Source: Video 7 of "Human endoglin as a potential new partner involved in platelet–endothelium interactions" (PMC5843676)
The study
The authors test whether endoglin, a membrane protein of endothelial cells, has a role in platelet adhesion, using purified human platelets on coated surfaces or cell monolayers, with and without flow.

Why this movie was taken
It is the untreated member of a pair; the other has the chemokine CXCL12 added. Washed human platelets labelled with calcein (green, marks whole platelets) were perfused into a microfluidic channel (BioFlux) lined with human umbilical vein endothelial cells (HUVEC), left 10 min without flow, then exposed to flow at 2 dynes/cm2 for 2 min. No CXCL12 here. The HUVEC are not stated to be labelled. Single panel, fluorescence microscopy, 10x objective; flow runs left to right. No clock or scale bar is visible in the two frames seen, and the frame interval is not given. The file was identified from its number and the supplementary legend; the frames carry no label.

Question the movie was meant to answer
How do platelets on an untreated HUVEC monolayer behave when flow is applied, and how many stay in place?

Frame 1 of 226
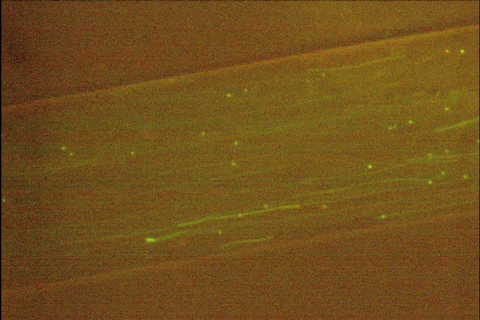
This channel models a small vessel: human endothelial cells (HUVEC) line its floor, and washed platelets have been resting on them for 10 minutes without flow. Calcein, retained in the cytoplasm of intact platelets, reports where platelets are but not whether they are activated. The HUVEC give no recognisable signal, so neither the monolayer's integrity nor its endoglin can be judged here. Healthy endothelium normally repels platelets through nitric oxide, prostacyclin, surface CD39 and its glycocalyx, and resting platelets keep integrin αIIbβ3 in a low-affinity state. Flow at 2 dynes/cm2, a gentle, vein-like shear, tests which contacts bear load. Without CXCL12, this run gives the baseline for adhesion, against which an endoglin-dependent contribution can be sought.

Flow is evidently already on. Many platelets are being carried along the channel, drawn into streaks parallel to its walls during the exposure, while about 28 compact spots, mostly single and scattered, are platelets that are stationary or nearly so. One further bright spot near the lower wall has a tail on one side only, so this platelet or small aggregate probably paused for part of the exposure; one frame cannot say whether it arrived along the tail or left along it. The sparse spots suggest weak adhesion, but one frame cannot separate firm attachment from brief arrest, nor show how many platelets have already washed away.

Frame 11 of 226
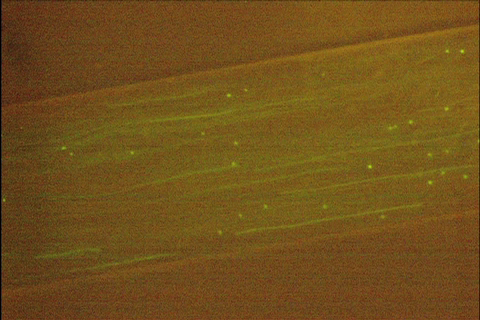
The endothelium briefly holds one passing platelet, or small aggregate, near the lower wall and then loses it. Its trail first leads into a compact bright spot, next leads away from that spot on the other side, and now continues farther along the wall. The pause spans the boundary between two exposures and, if its travelling speed was steady, lasted about two thirds of one exposure. That fits a transient tether too weak to mature, though a momentary obstruction by surface relief could also stop it. The continuous three-step path shows motion against the stated flow, so the display is probably reversed or the stated direction mistaken.

The roughly 28 stationary platelets hold their positions while others stream past, so they bear the load rather than slowing briefly. None visibly slides or rolls, and no passing platelet becomes a lasting new attachment. The anchors may be αIIbβ3 bound through fibrinogen to endothelial integrins, αIIbβ3 or α5β1 bound to endoglin's RGD motif, as reported in other work (PMC6363663), or matrix exposed at gaps in the monolayer; calcein cannot tell these apart. The attached platelets stay compact, with no sign that they recruit passing ones, as strongly activated platelets releasing ADP and thromboxane might.

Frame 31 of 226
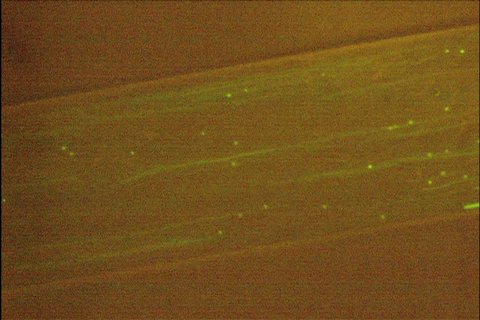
The attached platelets neither leave nor gain neighbours over this interval: every one that can be followed, including the close pairs, keeps its place without visible sliding. Their bonds therefore tolerate this gentle shear, while the endothelium still captures almost nothing from the passing stream. Most of the holding contacts probably formed during the static incubation, when platelets had time to settle, whereas flowing platelets have only brief contact.

Some moving platelets trace paths across or up to attached ones, yet the anchored platelets stay put and no cluster grows. They may simply pass overhead at another depth, so this is weak evidence against platelet-platelet capture. A bright, short trail now appears near the lower wall at the end from which moving platelets arrive, so a slower or larger platelet aggregate is probably entering; its fate is unknown. Each exposure is repeated over about six or seven movie frames, so this interval adds only three independent observations of stability.

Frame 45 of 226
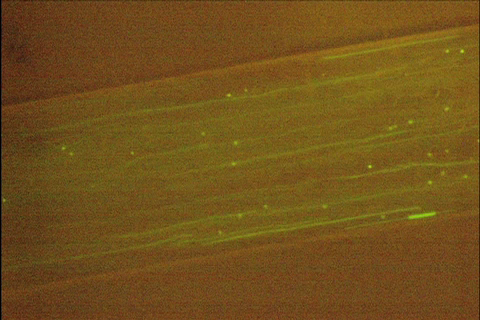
A bright platelet or small aggregate is travelling steadily beside the lower wall without being captured by the endothelium. Its successive short trails lie end to end and are nearly equal in length, so it neither halts nor visibly slows. Neighbouring platelets draw trails several times longer, so it is much slower than they are. It probably rides in the slow fluid near a channel surface, or rolls on the HUVEC through short-lived bonds, such as P-selectin with PSGL-1 or GPIbα; a smooth path cannot separate these. Slow travel also concentrates its calcein light, so brightness alone does not prove an aggregate.

Like the earlier body, it moves against the stated flow direction, which again suggests a reversed display. Meanwhile, the attached platelets keep their places and no lasting new attachment is evident. Repeated images mean this interval adds only a few independent observations.

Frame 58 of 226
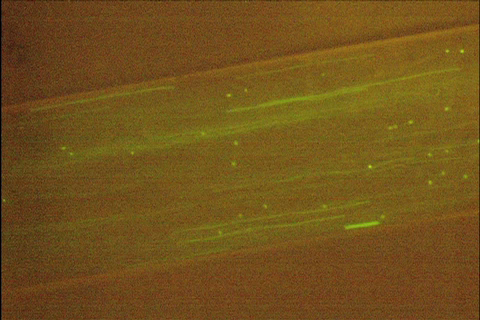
The endothelium still lets the slow bright platelet, or small aggregate, go by: it passes right beside an attached platelet near the lower wall without sticking to it or dislodging it. Its latest trail is slightly longer than the previous two, which argues against the gradual slowing expected if adhesive bonds were accumulating. The attached platelet apparently offers no effective capture, although the two may differ in depth.

A second platelet can now be followed along the upper wall. Its successive trails also lie nearly end to end and advance in the same direction as the slow body, strengthening the case that displayed flow opposes the stated direction. It covers about four to five times more distance per exposure despite running similarly close to a side wall. Side-wall drag alone therefore poorly explains the slow body; it probably travels closer to the channel floor or roof, or touches the HUVEC transiently.

The attached platelets all appear to keep their places, with no lasting new neighbour, extending the picture of sparse but load-bearing adhesion.

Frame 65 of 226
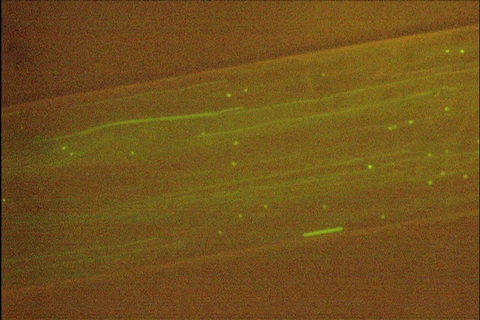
The slow platelet, or small aggregate, has now moved clear of the attached platelet it passed near the lower wall, leaving that platelet in place and showing no sign of being held back. Its new trail, starting about where the last one ended, is again slightly longer while its distance from the side wall is little changed. Growing adhesive drag would shorten the trails, so rolling toward arrest now looks less likely. A slight lift away from the HUVEC surface could explain the gain, but depth is not resolved.

A bright platelet trail in the upper half probably continues the long one seen before, moving the same way and covering roughly five times the slow body's distance. This further supports displayed flow opposing the stated direction.

The endothelium keeps all the attached platelets I can follow, with no lasting additions. Essentially only one new exposure separates these views, so this adds little to the evidence for durability.

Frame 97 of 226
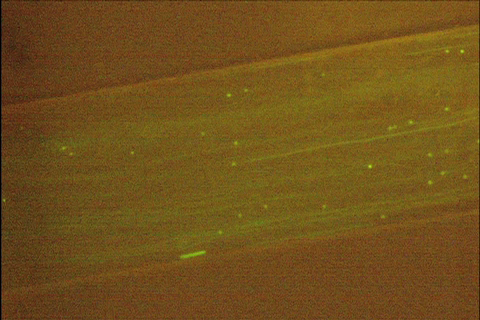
The slow platelet, or small aggregate, now loses speed beside the lower wall while the endothelium still fails to stop it. Its trails remain nearly end to end but shorten with each new exposure, by about a third overall, with the loss tapering off. This reverses the earlier lengthening, so my inference that rolling toward arrest was unlikely now looks too strong. Short-lived bonds with the HUVEC could be adding drag, or the body may simply be settling into slower fluid near the channel floor. Some other platelets still draw very long trails, which argues against a large fall in flow, though a modest one is possible.

The slow body passes another attached platelet without sticking or displacing it, and slows both before and after, so that platelet is unlikely to be the brake. All attached platelets I can follow hold their places, with no clear lasting addition: the few existing contacts endure while new capture remains inefficient.

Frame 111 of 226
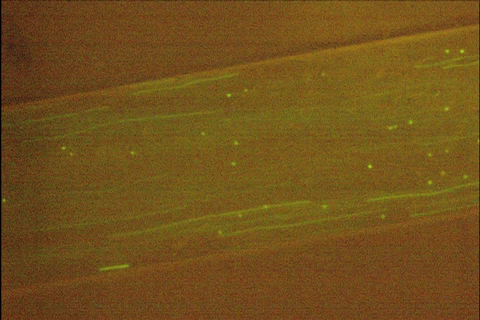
The slow platelet, or small aggregate, still escapes capture by the endothelium and is regaining speed. Its trails stay nearly end to end along the lower wall: after a further slight dip they lengthen again, the latest being about a quarter longer than the shortest. The slowing I noted earlier therefore did not lead to arrest, and steadily accumulating bonds look unlikely. Brief HUVEC contacts that form and break, small changes in height, tumbling of an irregular aggregate or slight variation in pump flow could all produce such swings.

A fast platelet in the lower half leaves two successive, nearly end-to-end trails in the same direction as the slow body, covering roughly seven times its distance per exposure. This again supports displayed flow opposing the stated direction. Its path overlies attached platelets without being halted or displacing them, though they may lie at different depths.

The attached platelets I can clearly follow keep their places, with no lasting addition, over only about three new exposures.

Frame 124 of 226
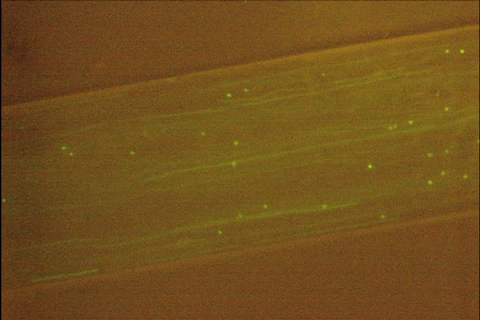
The slow platelet, or small aggregate, continues past the HUVEC along the lower wall without being captured. Its trail now looks about twice as long and fainter, but this view blends two successive exposures: the trail already present is still there, with a new step added at its end. The step before matched the one seen earlier, and the new one is only about an eighth longer, so the platelet has sped up modestly, not doubled its speed. That extends its recovery from the earlier slowing and further weakens the case for accumulating bonds. A small lift into faster fluid, loss of a few brief contacts or variable pumping could each explain it.

The endothelium keeps the attached platelets I can follow in place, including the close pairs, and gains no clear lasting additions. Another fast platelet's path overlies an anchored one in mid-channel without dislodging it, though they may lie at different depths. With only about two new exposures, this is modest further support for sparse, load-bearing adhesion.

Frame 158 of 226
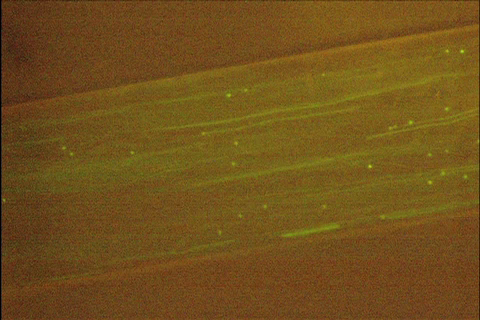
The endothelium has failed to capture the slow platelet, or small aggregate, which leaves the view along the lower wall without arresting. This resolves its earlier speed swings: any contacts it made with the HUVEC never matured into a lasting hold.

More bright bodies now travel the same lane and are not captured either. Successive, nearly end-to-end trails show one moving about two and a half times as far per exposure as the departed body. A second moves about one and a half times as far, slowing only slightly. These differences probably reflect height above the channel floor, body size or transient bonds. All move against the stated flow direction, further supporting a reversed display.

The second body's path overlies an anchored platelet near the lower wall, which neither holds it nor is dislodged, although depth is unresolved. The anchored platelets I can clearly follow keep their places, including the close pairs, and none gains a lasting neighbour. Without CXCL12, established contacts still bear load while new capture remains inefficient.

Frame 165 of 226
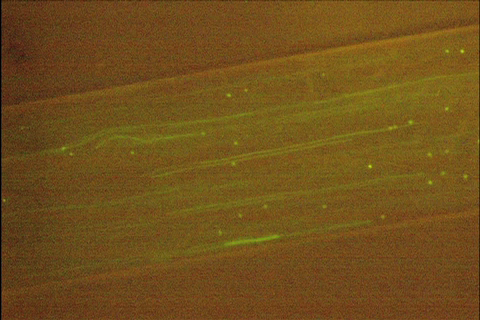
The untreated endothelium still lets the slow bright body along the lower wall pass without arresting it. Its new trail begins about where the last one ended and is perhaps a tenth shorter, too small a loss to show that adhesive bonds are building. A fainter, faster body in the same lane has passed an anchored platelet, leaving it in place, and is closing on the slow body. No contact is resolved, so neither aggregation nor its absence can be judged.

Two platelet paths bend sideways near the anchored pair at the outgoing end, while the anchored platelets stay sharp, so stage vibration is unlikely. Paths seen around frame 65 bent in the same region, one of them on a closely similar course, so the fluid probably flows around something fixed, such as a raised endothelial cell, rather than a passing body.

The anchored platelets, about 28, all appear to hold beside this deflection and gain no clear neighbour. Essentially one new exposure separates these views, so this adds little evidence of durability.

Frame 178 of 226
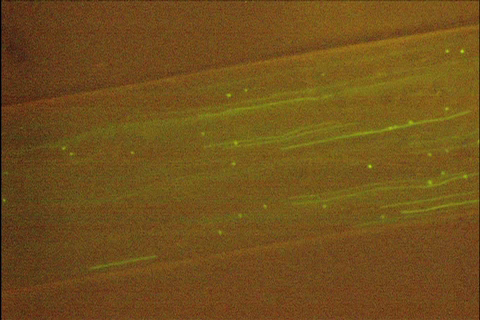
The endothelium still has not captured the slow bright platelet, or small aggregate, which is probably the body now farther along the lower wall, nearing the outgoing end. Its new trail is about one trail length beyond the last, as expected if one exposure passed between views, and is roughly a fifth longer. The slight slowing I noted therefore did not develop into arrest; brief HUVEC contacts may have broken, or the body may have risen into faster fluid. The fainter platelet closing on it is no longer distinguishable, so whether they touched is unknown.

Near the anchored pair at the outgoing end, only a faint, diffuse path still follows the bend. That weakly favours a fixed obstacle, such as a raised endothelial cell, over a passing body.

The anchored platelets I can follow all hold, including those crossed by new fast trails, and none clearly gains a neighbour: existing bonds still bear this shear without recruiting platelets from the stream.

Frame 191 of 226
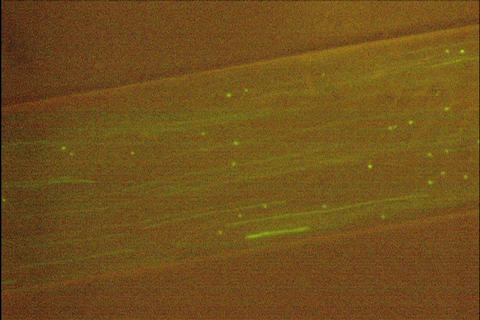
The untreated endothelium again fails to capture a passing platelet. The slow bright body makes one more step of similar length along the lower wall and has now essentially left the view, so its speed swings never led to firm adhesion.

A second bright platelet, or small aggregate, follows it in the same lane. Its path overlies an anchored platelet without dislodging it, and its next trail, end to end with the last, is about a quarter shorter and brighter. Brief HUVEC or platelet contacts may have added drag, but settling into slower fluid near the floor fits equally well; one shortened step does not show rolling or progress toward arrest.

Near the anchored pair at the outgoing end, another platelet bends along almost exactly the course taken by one at frame 65. Paths also bend in mid-channel, in the same region as some earlier ones. Fluid therefore seems to be steered at several fixed places, probably by an uneven HUVEC layer, rather than by a brief sideways flow.

All of the roughly 28 anchored platelets hold, without lasting additions.

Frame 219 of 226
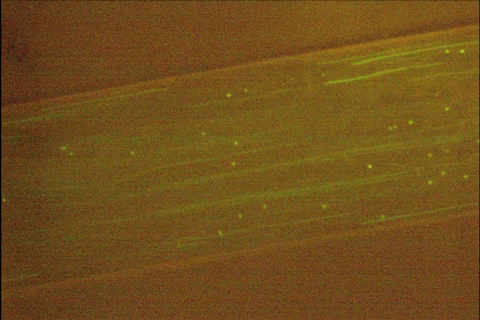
The untreated endothelium again fails to hold the second bright platelet, or small aggregate, along the lower wall. The shortening I noted continues for one more step as it passes close to an anchored platelet, then reverses: later trails lengthen by about a third from the shortest, and the body reaches the outgoing edge. Any drag from brief HUVEC or platelet contacts was therefore reversible, although small changes in height or pump flow could give the same swing. The anchored platelet stays in place.

A moving platelet in the upper half takes a wavy path below an anchored pair, bending where another platelet's path bent around frame 129. A later one traces a hooked path in the lower half, beside faint fixed relief that may be a raised cell. Deflections that recur at the same places fit an uneven endothelial surface better than transient sideways flow.

New bright bodies enter along the upper wall, also uncaptured so far. All of the roughly 28 anchored platelets, including faint ones, appear to hold without lasting additions, consistent with few but durable contacts and inefficient capture under flow.

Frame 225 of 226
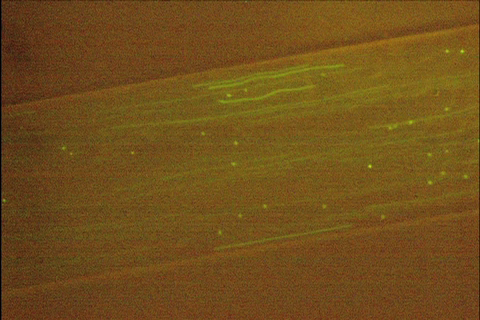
The untreated endothelium ends the run as it began, keeping its anchored platelets while those in the stream pass by. The bright bodies along the upper wall (three can now be told apart) each advance about one trail length, flank the anchored pair there, and are neither held nor dislodge it. The lowest one's trail is about a fifth shorter, which is too little to show adhesive braking. Its path almost exactly retraces the wavy course that a different platelet took past this pair around frame 129, and its neighbours ripple in similar places. Fixed surface relief, probably raised HUVEC, is therefore likely to be steering the fluid here, rather than each body tugging on its own bonds. A body along the lower wall also passes an anchored platelet uncaptured.

All of the roughly 28 anchored platelets remain, with no lasting addition, though this interval adds essentially one new exposure. Without CXCL12, contacts probably made during static incubation resist this gentle shear, but new capture is rare. How many platelets detached when flow began is unknown, so the retained fraction cannot be calculated. This run alone cannot test endoglin's role.

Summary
HUVEC line this model vessel, and calcein marks platelets that settled on them during 10 minutes without flow. Healthy endothelium is known from other work to keep platelets quiescent, so only a few contacts should bear load. Flow was already on at frame 1, with most visible platelets streaking past about 28 sparse, stationary ones. All 28 kept their places through the end of the run without visible sliding, and none gained a lasting neighbour. Their bonds probably formed during the static incubation, perhaps through integrin αIIbβ3, but no receptor is shown.

Capture from the stream was at most momentary. One platelet or small aggregate near the lower wall stopped for about two thirds of an exposure (frames 1–8), then moved on. A slow bright body travelled beside the lower wall from about frame 31; it sped up by 65, slowed by over a third by 97–109, recovered by 111–128 and left by about 135 without arresting. Later bright bodies also passed uncaptured. All trails that can be followed advanced against the stated flow direction, as they also do in the CXCL12 companion, so the displays are probably reversed or the stated direction mistaken. The 226 frames hold only about 34 distinct exposures at unknown spacing, so durations cannot be given.

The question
Partly answered. On untreated HUVEC, platelets visible under flow fall into two groups: a sparse set of 28 that stays put, and many that stream past without lasting capture. Retention during the recorded flow is complete, 28 of 28. Losses would have been seen: the CXCL12 companion, judged the same way, starts with about 51 anchored platelets and loses three of them, plus a late arrival that detaches again. One pair of single fields does not establish a CXCL12 effect. The fraction surviving flow onset is unknown because no pre-flow frame exists, and early washout may have been missed. Calcein reports neither activation nor receptors, and this run alone tests neither CXCL12 nor endoglin. Other work from the field describes endothelial endoglin binding αIIbβ3 and giving attached platelets resistance to detachment (PMC6363663).

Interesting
First, different platelets bend at the same places long apart: one course near the outgoing pair recurs at frames 65, 155 and 188, and a wavy one beside the upper pair at 129 and 225. Faint fixed relief, including spindle shapes, also appears on the floor over the run. Raised HUVEC probably steer the near-surface flow. Confidence is high that the bends are fixed, moderate for the cause. Labelling HUVEC membranes and mapping their height would test it.

Second, several anchored platelets lie in close pairs throughout, but their spacing is no tighter than random placement in the channel would give, and they show no clear preference for visible relief once position along the channel is allowed for. Special adhesive sites are therefore not supported here, though 28 platelets give little power. Staining VE-cadherin, von Willebrand factor and exposed matrix would help.

Third, flowing bodies paused or changed speed reversibly but never arrested, and anchored platelets recruited no lasting neighbours. Transient bonds, height changes or surface relief could explain the first; low activation or endothelial inhibition the second. Confidence is high for what happened, low for cause, because depth is unresolved. Depth-resolved tracking with P-selectin, PSGL-1 or GPIbα blockade, and imaging activated αIIbβ3 while inhibiting nitric oxide, prostacyclin or CD39, would separate these.

